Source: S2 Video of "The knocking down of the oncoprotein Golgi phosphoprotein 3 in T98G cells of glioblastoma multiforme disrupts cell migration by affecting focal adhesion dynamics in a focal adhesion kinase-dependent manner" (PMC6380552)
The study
GOLPH3 is a Golgi protein reported to be overexpressed in several human cancers, including gliomas. The authors stably reduce it by shRNA in T98G cells, a human glioblastoma multiforme line, and test cell shape, migration, the actin cytoskeleton and focal adhesions.

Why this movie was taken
It is the live-cell part of the focal adhesion analysis. Cells were transiently transfected with vinculin tagged with mCherry; vinculin is a focal adhesion protein, used here to mark these adhesions. Left panel, labelled shLuc: a control cell expressing an shRNA against luciferase. Right panel, labelled shGOLPH3: a cell expressing an shRNA against GOLPH3. Both are shown in greyscale, brighter meaning more mCherry-vinculin. Images are single z-slices from a spinning-disk microscope with a 63x oil objective, taken every 30 s; the printed clock runs from 0.0 to 60.0 min. No scale bar is visible in the frames shown.

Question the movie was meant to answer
How is mCherry-vinculin distributed, and how does it behave over time, in control cells and in cells with reduced GOLPH3?

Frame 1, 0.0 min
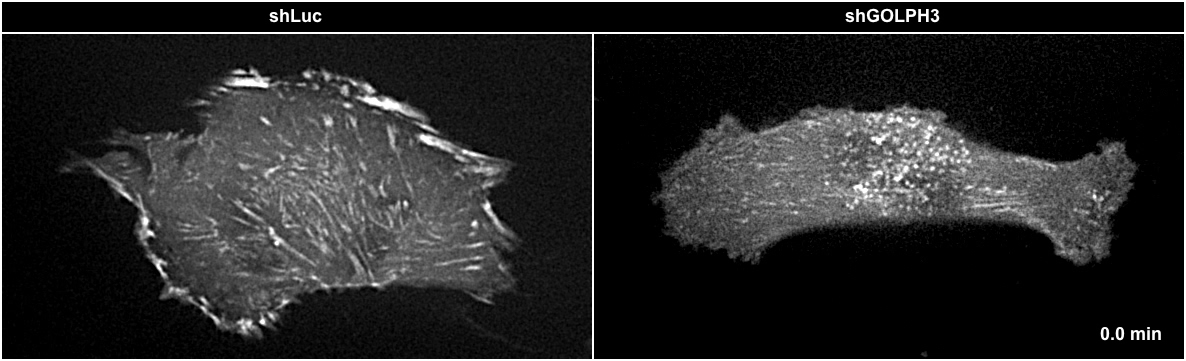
Focal adhesions are the sites where a glioblastoma cell grips its substrate. Integrins bind matrix outside, talin links them to actin inside, and vinculin is recruited as actomyosin tension opens its binding sites on talin, reinforcing the link. In migrating cells, small adhesions normally form under the advancing edge, then either turn over or mature into elongated plaques on stress fibres, and must disassemble for the rear to let go. GOLPH3 sits far from these sites: it binds PI4P on Golgi membranes and, through MYO18A, helps pull out carriers bound for the surface, so any effect of its loss on adhesions is probably indirect. The hour of imaging tests whether that loss changes where vinculin sits and how it turns over.

At the start, the control cell is broadly spread and heavily anchored, with vinculin in thick plaques along much of its margin and in many slender streaks under its body, probably aligned with stress fibres. The knockdown cell is elongated, with two flared ends; its edge lacks comparable plaques, and vinculin is largely diffuse, with fine streaks along the long axis. Its central region holds many round puncta, too round and clustered for typical adhesions. They could be vesicles, lysosomes accumulating mCherry, or aggregates; vinculin alone cannot tell. This is one cell per condition, possibly at different expression or display levels.

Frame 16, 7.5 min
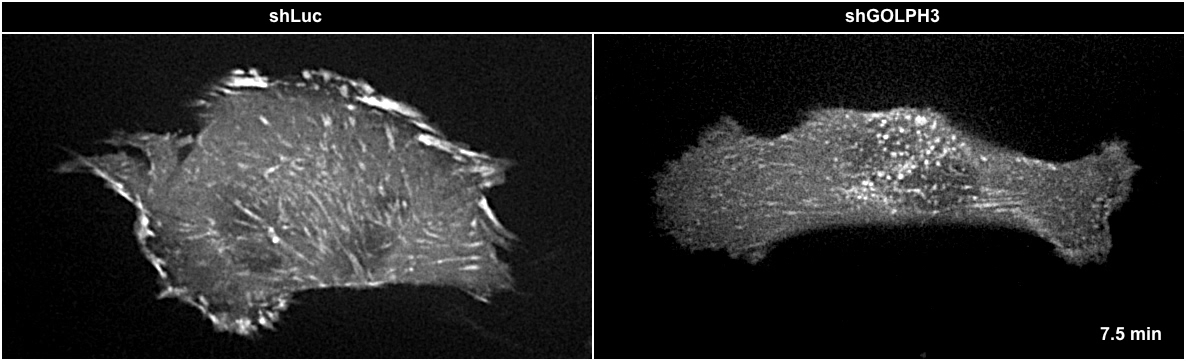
Over these minutes the control cell holds its grip while the knockdown cell mostly rearranges its interior. The control's thick marginal plaques keep their positions, so these adhesions are long-lived on this timescale. Part of their vinculin may still be exchanging: in photobleaching of other cells only about 40% stayed bound for over half an hour [PMC6639384]. Some slender streaks under the body fade, either by disassembly or by slipping out of the single optical slice. Beside its tapered protrusion, the membrane sheet remodels modestly.

In the knockdown cell, the round puncta shift and regroup from one minute to the next, while the number that are bright only flickers between frames, with no lasting fall. Such mobility argues against substrate-bound adhesions and favours vesicles or other mobile bodies, with small focus changes adding to the flicker. The fine streaks along the long axis are steadier, so they are the better adhesion candidates. The flared ends ruffle slightly without building large plaques, and neither cell clearly migrates.

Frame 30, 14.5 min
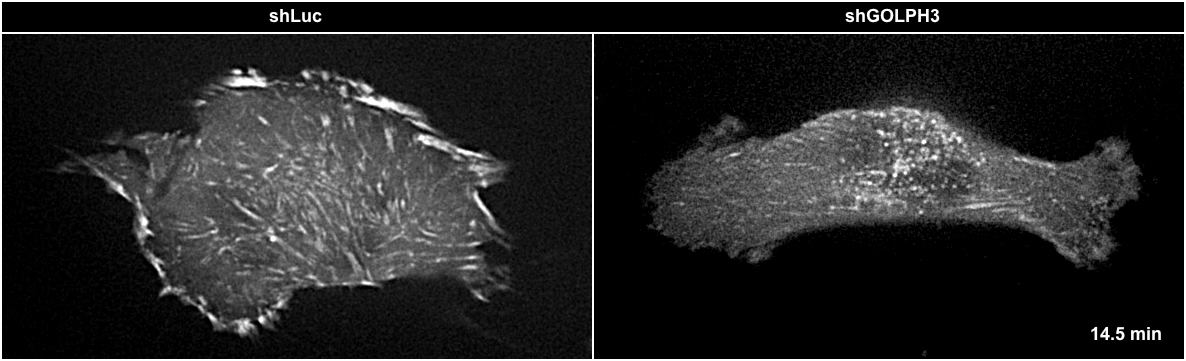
The control cell's anchorage outlasts the membrane around it. At the corner opposite its tapered protrusion, the thin sheet draws back and becomes ragged, while the parallel vinculin streaks just inside stay in place, so these adhesions probably still resist pulling by stress fibres as the unsupported edge gives way. The marginal plaques also hold. Under the body, streaks blur around 11 min and then return sharper in the same places; this shared change points to focus, so the fading noted earlier was probably mostly loss from the slice rather than disassembly.

The knockdown cell changes its outline more than its vinculin pattern. One shoulder beside the cell body pulls in and smooths, and the flared ends keep ruffling without gaining thick plaques. Weakly anchored margins could permit this, but tension was not measured. The central puncta keep rearranging around darker areas and remain numerous, so there is no sustained loss of them. Neither cell translocates.

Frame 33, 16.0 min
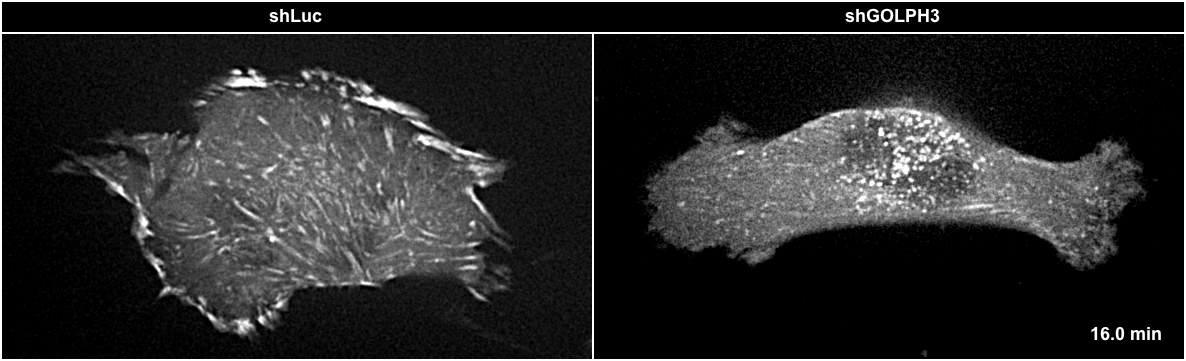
The two cells' adhesions barely change in this interval. What changes is probably the level at which the knockdown cell is sampled, and this shows its layering. At 15.0 min its round puncta dim and blur while several fine streaks beside the cell body stay visible. By 16.0 min the puncta are bright and sharp, and many streaks are fainter against a brighter cytoplasm. This opposite behaviour suggests that the slice moved from near the substrate to higher in the cell, so the puncta probably lie above the ventral adhesions, as vesicles, lysosomes or aggregates would. Real vinculin recruitment within a minute is less likely, because the whole cell brightens too.

Several punctum clusters keep roughly the same arrangement through the dip, so a brief dimming of this kind is better read as focus than as loss of puncta. The darker areas among them may be nucleus or other organelles that exclude vinculin. The knockdown cell's flared ends still lack thick plaques, while the control's marginal plaques and inner streaks persist in place.

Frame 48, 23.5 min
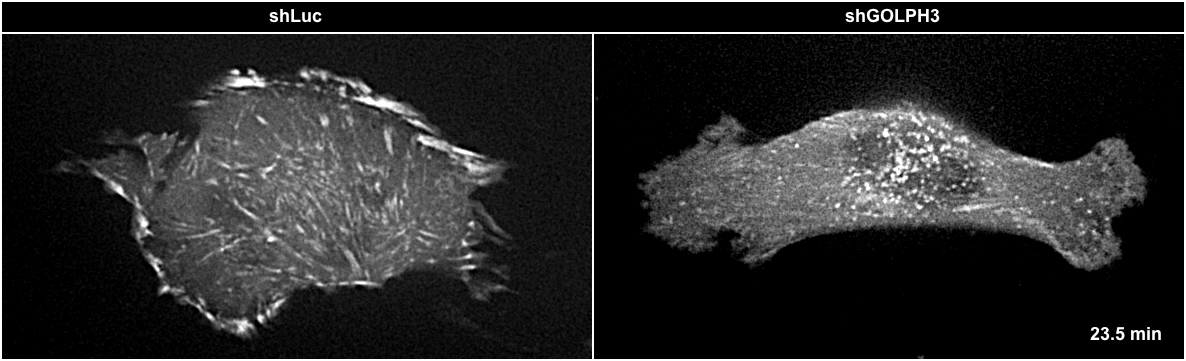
In both cells the edges remodel, and the control now loses one of its anchors. The long marginal plaque at its ragged corner, already dimming by 15 min, falls to about a third of its 15-min brightness by 21 min, leaving a dim flap of membrane in its place. The tips of the parallel streaks beside it and the other thick plaques stay bright, so a focus change does not explain it; the adhesion probably disassembles as the corner retracts. The sheet beside the tapered protrusion, now separated from the body by a dark cleft, is left as a small fan. Most inner streaks barely move, so those adhesions probably still bear stress-fibre tension.

In the knockdown cell, the flared ends fold into deeper notches and reshape their lobes, still without building thick plaques. One elongated streak beside the cell body brightens and slides slowly toward the nuclear region while the puncta reshuffle around it, supporting a lasting adhesion or one that is pulled inward. A shorter streak among the puncta sharpens around 21 to 22 min and then fades; it could be a transient adhesion, aligned vesicles or a focus change. The two darker areas hold their positions with puncta packed between them, consistent with a lobed nucleus or two nuclei, though no nuclear marker confirms this.

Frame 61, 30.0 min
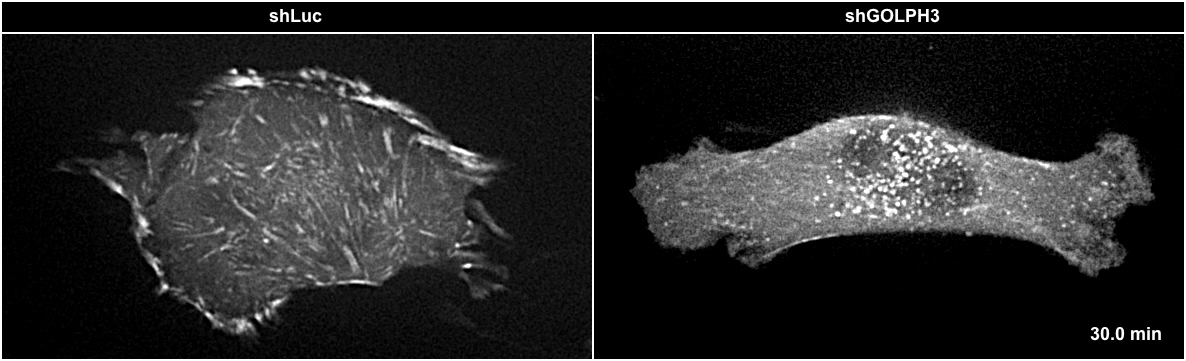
The control cell keeps most of its grip while thin membrane continues to withdraw between anchors. At the ragged corner, the edge now curves inward more smoothly between vinculin-bearing projections, as expected when stress-fibre tension is borne by discrete adhesions and the unsupported edge gives way. The parallel streaks that ran to this corner have shortened mainly to compact foci at the bases of the projections, so the adhesion ends outlast the rest of each streak. The thick marginal plaques elsewhere stay in place.

The knockdown cell extends both flared ends slightly, so it lengthens a little, and its bowed body begins to settle: the bulging margin sinks and the concave margin moves outward, each by roughly 1 to 2% of the cell's length. From about 27 min a thin vinculin line brightens along the concave margin beside the notched end, probably an edge under tension or slender adhesions along it. A small lobe on the opposite shoulder of this end fades and withdraws. The protrusions still build no thick plaques, so they are probably driven by actin assembly with little lasting anchorage behind them. The long streak beside the cell body persists to about 29 min, then fades at 30.0 min as the puncta and darker areas sharpen. This again suggests a higher slice rather than adhesion loss.

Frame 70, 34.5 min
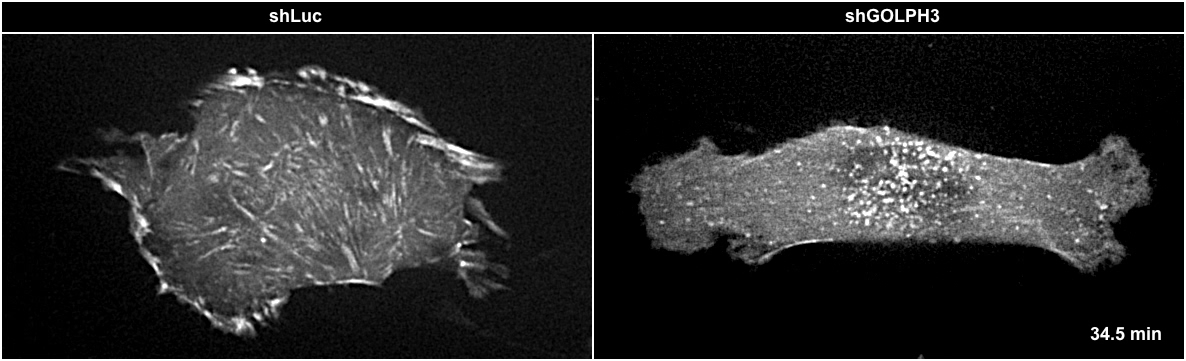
The knockdown cell's body, which had been settling slowly, straightens in one sudden step. Between 33.0 and 33.5 min the bulging margin drops by about 2% of the cell's length and the concave margin opposite shifts outward, and over the next minutes both move only a little further. The flared ends stay in place, which argues against drift or a change of slice alone. A step within 30 s fits release of some attachment under the bulging margin, so that tension between the two anchored ends pulls the middle straight; the small spikes left there may be retraction fibres. Neither tension nor release was measured directly.

The puncta and darker areas jump with the body, as interior organelles would, whereas the long streak beside the body does not shift sideways with them, as expected if it is held to the substrate. It is fainter but still detectable, supporting the focus explanation for its fading at 30.0 min, and finer streaks become visible between it and the nearer flared end. The ends still lack thick plaques. In the control, the remaining thick plaques and inner streaks persist with little edge remodelling.

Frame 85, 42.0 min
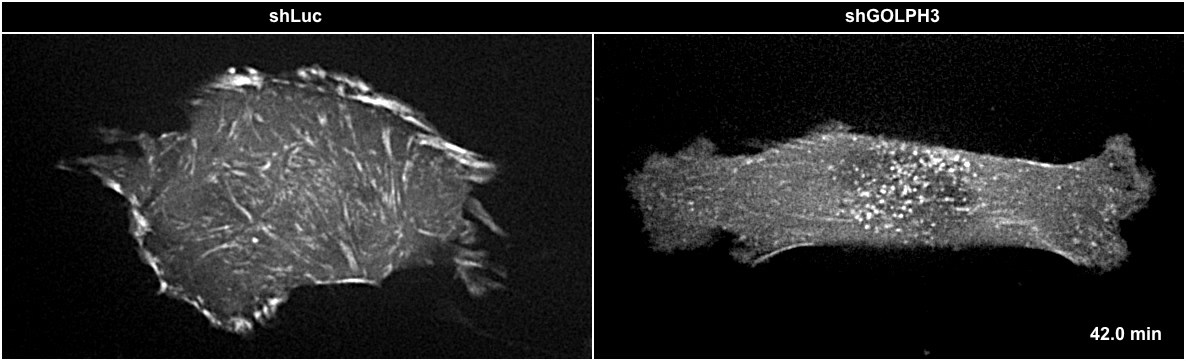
The knockdown cell stops straightening and pushes a small new protrusion from the margin over its body, where the edge had just pulled in. A thin, dim sheet appears there by about 37 min, widens by 38 min and persists to 42.0 min with a ragged rim, so it is more than a passing ruffle. Branched actin assembly probably drives it, though actin is unlabelled. Fine oblique vinculin streaks become visible just inside this margin from about 39.5 min. They could be small adhesions forming behind the sheet, existing ones coming into focus or membrane folds; none thickens into a plaque.

Other slender streaks under the body sharpen around 41 to 42 min as the puncta dim slightly, which again suggests a lower slice rather than sudden adhesion assembly. The flared ends keep reshaping, and one lobe narrows. The control's thick plaques hold, but its inner adhesions are not frozen: a file of slender streaks running inward from one thick plaque lengthens and sharpens while the rest of the body keeps its streak density. Local reinforcement along stress fibres is a likely reason, since a focus change should have sharpened the whole body.

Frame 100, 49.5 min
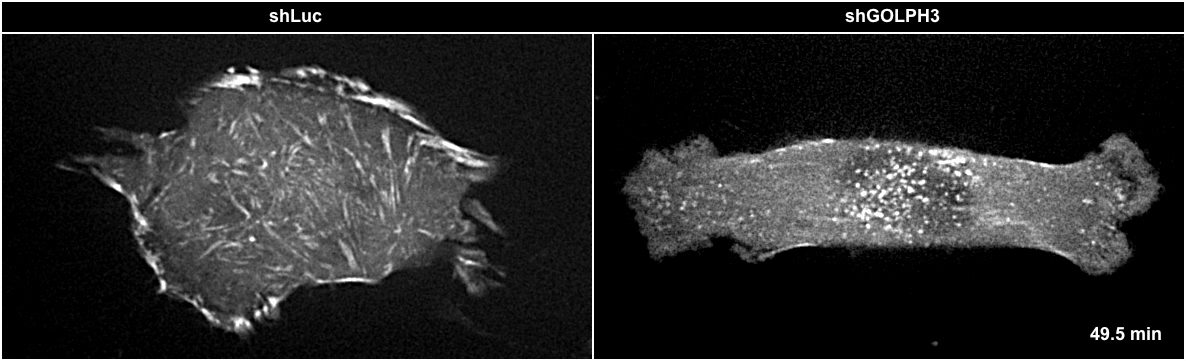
The knockdown cell abandons its small side protrusion. The thin sheet over its body shrinks by about 44.5 min, leaves a bright tuft at 46.0 min and is gone by 47 to 48 min, so it lasted only about ten minutes. The oblique vinculin streaks behind it give way to short streaks lying along the smooth margin, and a compact bright one remains where the sheet was. Small adhesions may have been gathered or reinforced as contractile actin bundles pulled the edge taut, but folded membrane would also look bright. It is the closest this margin has come to a plaque, and is still far smaller than the control's.

The flared ends widen and round their lobes, and round puncta become clearer there, through either transport outward or a higher slice; fading streaks beside the body favour the slice. The control's plaques and inner streaks hold, while membrane at its ragged corner withdraws slightly further.

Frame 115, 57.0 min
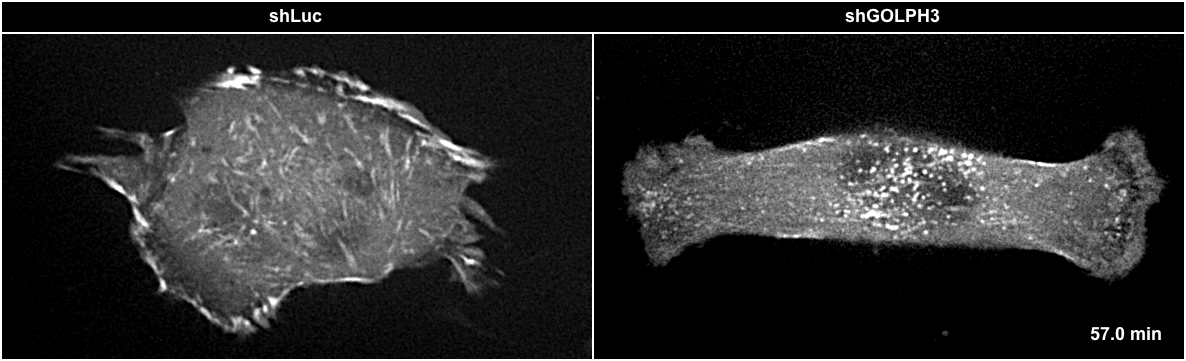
The knockdown cell tidies its outline, withdrawing membrane along its flank while spreading it at one end. The small flap on the margin opposite the former side sheet shrinks from 51.0 min and is gone by 53.0 min, leaving a smooth edge with the vinculin line that already followed this margin now a short, bright streak. That streak and the compact one on the other margin both stay nearly in place to 57.0 min. This persistence favours small adhesions under a taut edge over passing membrane folds, though an edge-on cortex could look similar.

At the end that had two lobes, these merge between about 53.0 and 57.0 min into one continuous fan, probably as actin assembly fills the gap; no thick plaques form behind it. At the opposite end, round puncta gather into a cluster, roughly doubling in number, while the fan's end gains few. A higher slice should raise both, so outward transport or local clustering is more likely. A faint fringe also appears over the nuclear region.

In the control, marginal plaques hold, but inner streaks dim together as darker areas emerge in the cytoplasm, suggesting a higher slice more than coordinated disassembly.

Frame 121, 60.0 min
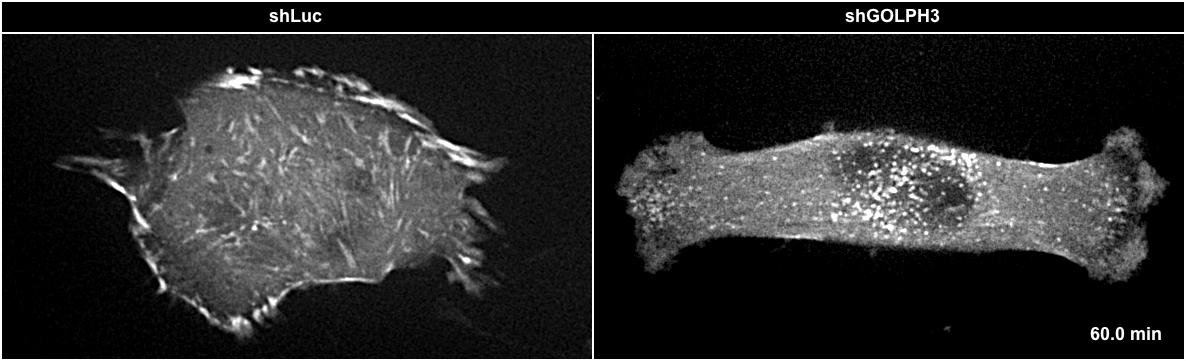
The knockdown cell ends the hour still reshaping its edges without building plaques. A slim projection rises beside the compact vinculin streak at about 58.0 min, is tallest near 59.0 min and is blunt by 60.0 min, so it is probably a brief actin-driven protrusion. That streak and its counterpart on the opposite margin keep nearly their brightness, so neither adhesion candidate lets go. The merged fan is lobed and notched again, so joining its lobes did not produce a lasting front.

The control's thick plaques remain, while the small fan beside its tapered protrusion thins a little further. Its inner streaks are a largely new arrangement compared with the start.

Over the hour, this control cell kept most of its thick marginal anchors, lost one at the retracting corner and gradually rebuilt its inner adhesions; the knockdown cell lengthened by about 14%, both ends creeping outward almost equally, on sparse, slender adhesion candidates and with mobile puncta. Reduced GOLPH3 could underlie this, perhaps through altered integrin delivery, integrin sialylation, which GOLPH3 supports in HeLa cells [PMC7700535], or contractility, but one cell per condition cannot establish that or give turnover rates.

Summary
Focal adhesions couple matrix-bound integrins to actin, and vinculin reinforces the link where actomyosin pulls. The control cell stayed heavily anchored for the hour. Its largest marginal plaques held their places from 0.0 to 60.0 min, but one long plaque at the ragged corner lost most of its vinculin between about 15 and 21 min as that corner retracted. The slender streaks under its body looked stable over several minutes yet were gradually replaced: by 49.5 min, with focus as sharp as at the start, little of the original pattern remained. Thin membrane withdrew between anchors, mostly from about 12 to 30 min, leaving vinculin on narrow projections.

The knockdown cell held much of its vinculin diffusely or in mobile round puncta, with fine streaks along its axis. Both flared ends crept outward almost equally, so it lengthened by about 14% without clear migration. Its bowed body straightened slowly from about 20 min, then in one step between 33.0 and 33.5 min. A side sheet appeared by 37 min and was gone by 48 min, leaving a compact streak. Two lobes merged by 57.0 min, then notched again. No thick plaques formed, perhaps because adhesions there bore less tension or received less, or less sialylated, integrin; none of these was measured.

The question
The movie answers partly. Distribution is clear for these two cells: the control concentrates vinculin in marginal plaques and many inner streaks, whereas the knockdown cell has a diffuse signal, puncta and sparse, slender adhesion candidates (0.0, 30.0 and 60.0 min). Behaviour differs by site. In the control, most thick plaques last the hour, while inner streaks remodel over tens of minutes, in line with adhesion lifetimes of about 20 to 90 min reported for other cells [PMC6639384]. In the knockdown cell, one long streak lasted at least half an hour while sliding toward the nuclear region, and thin vinculin lines along the margins persisted, so lasting adhesions are not absent. Some fading coincides with focus changes (15.0 and 30.0 min), so assembly and disassembly rates cannot be read for it. One cell per condition, with possibly different vinculin expression, cannot establish that GOLPH3 loss causes the difference. In the paper's migration movie knockdown cells are also narrower and less spread than controls, so the elongated shape is probably not peculiar to this cell.

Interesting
1. Round puncta gather at one flared end of the knockdown cell, roughly doubling from 49.5 to 60.0 min while the other end, which already had many, barely changes. They could be vesicles or lysosomes moving outward, or aggregates; a higher slice alone should affect both ends. Confidence is moderate that they are not adhesions, low on identity. Z-stacks with LAMP1, endosome and integrin markers, plus an mCherry-only control, would test this.

2. Control membrane withdraws between vinculin-bearing anchors, most of which outlast it, while one plaque at the same corner is lost. Discrete adhesions may carry the edge's tension, and the lost one may have let that stretch of edge go. Confidence is high in the retraction and the loss, low in which came first. Actin imaging with traction force microscopy or laser cutting of stress fibres would test it.

3. The knockdown cell straightens abruptly within 30 s while both ends stay in place. An attachment under its bulging margin may have let go, with opposed fronts pulling across a weakly anchored middle. Confidence is high in the sudden step, low in the cause. Faster imaging with interference reflection, myosin inhibition, detaching one end and GOLPH3 rescue across many cells would test this.

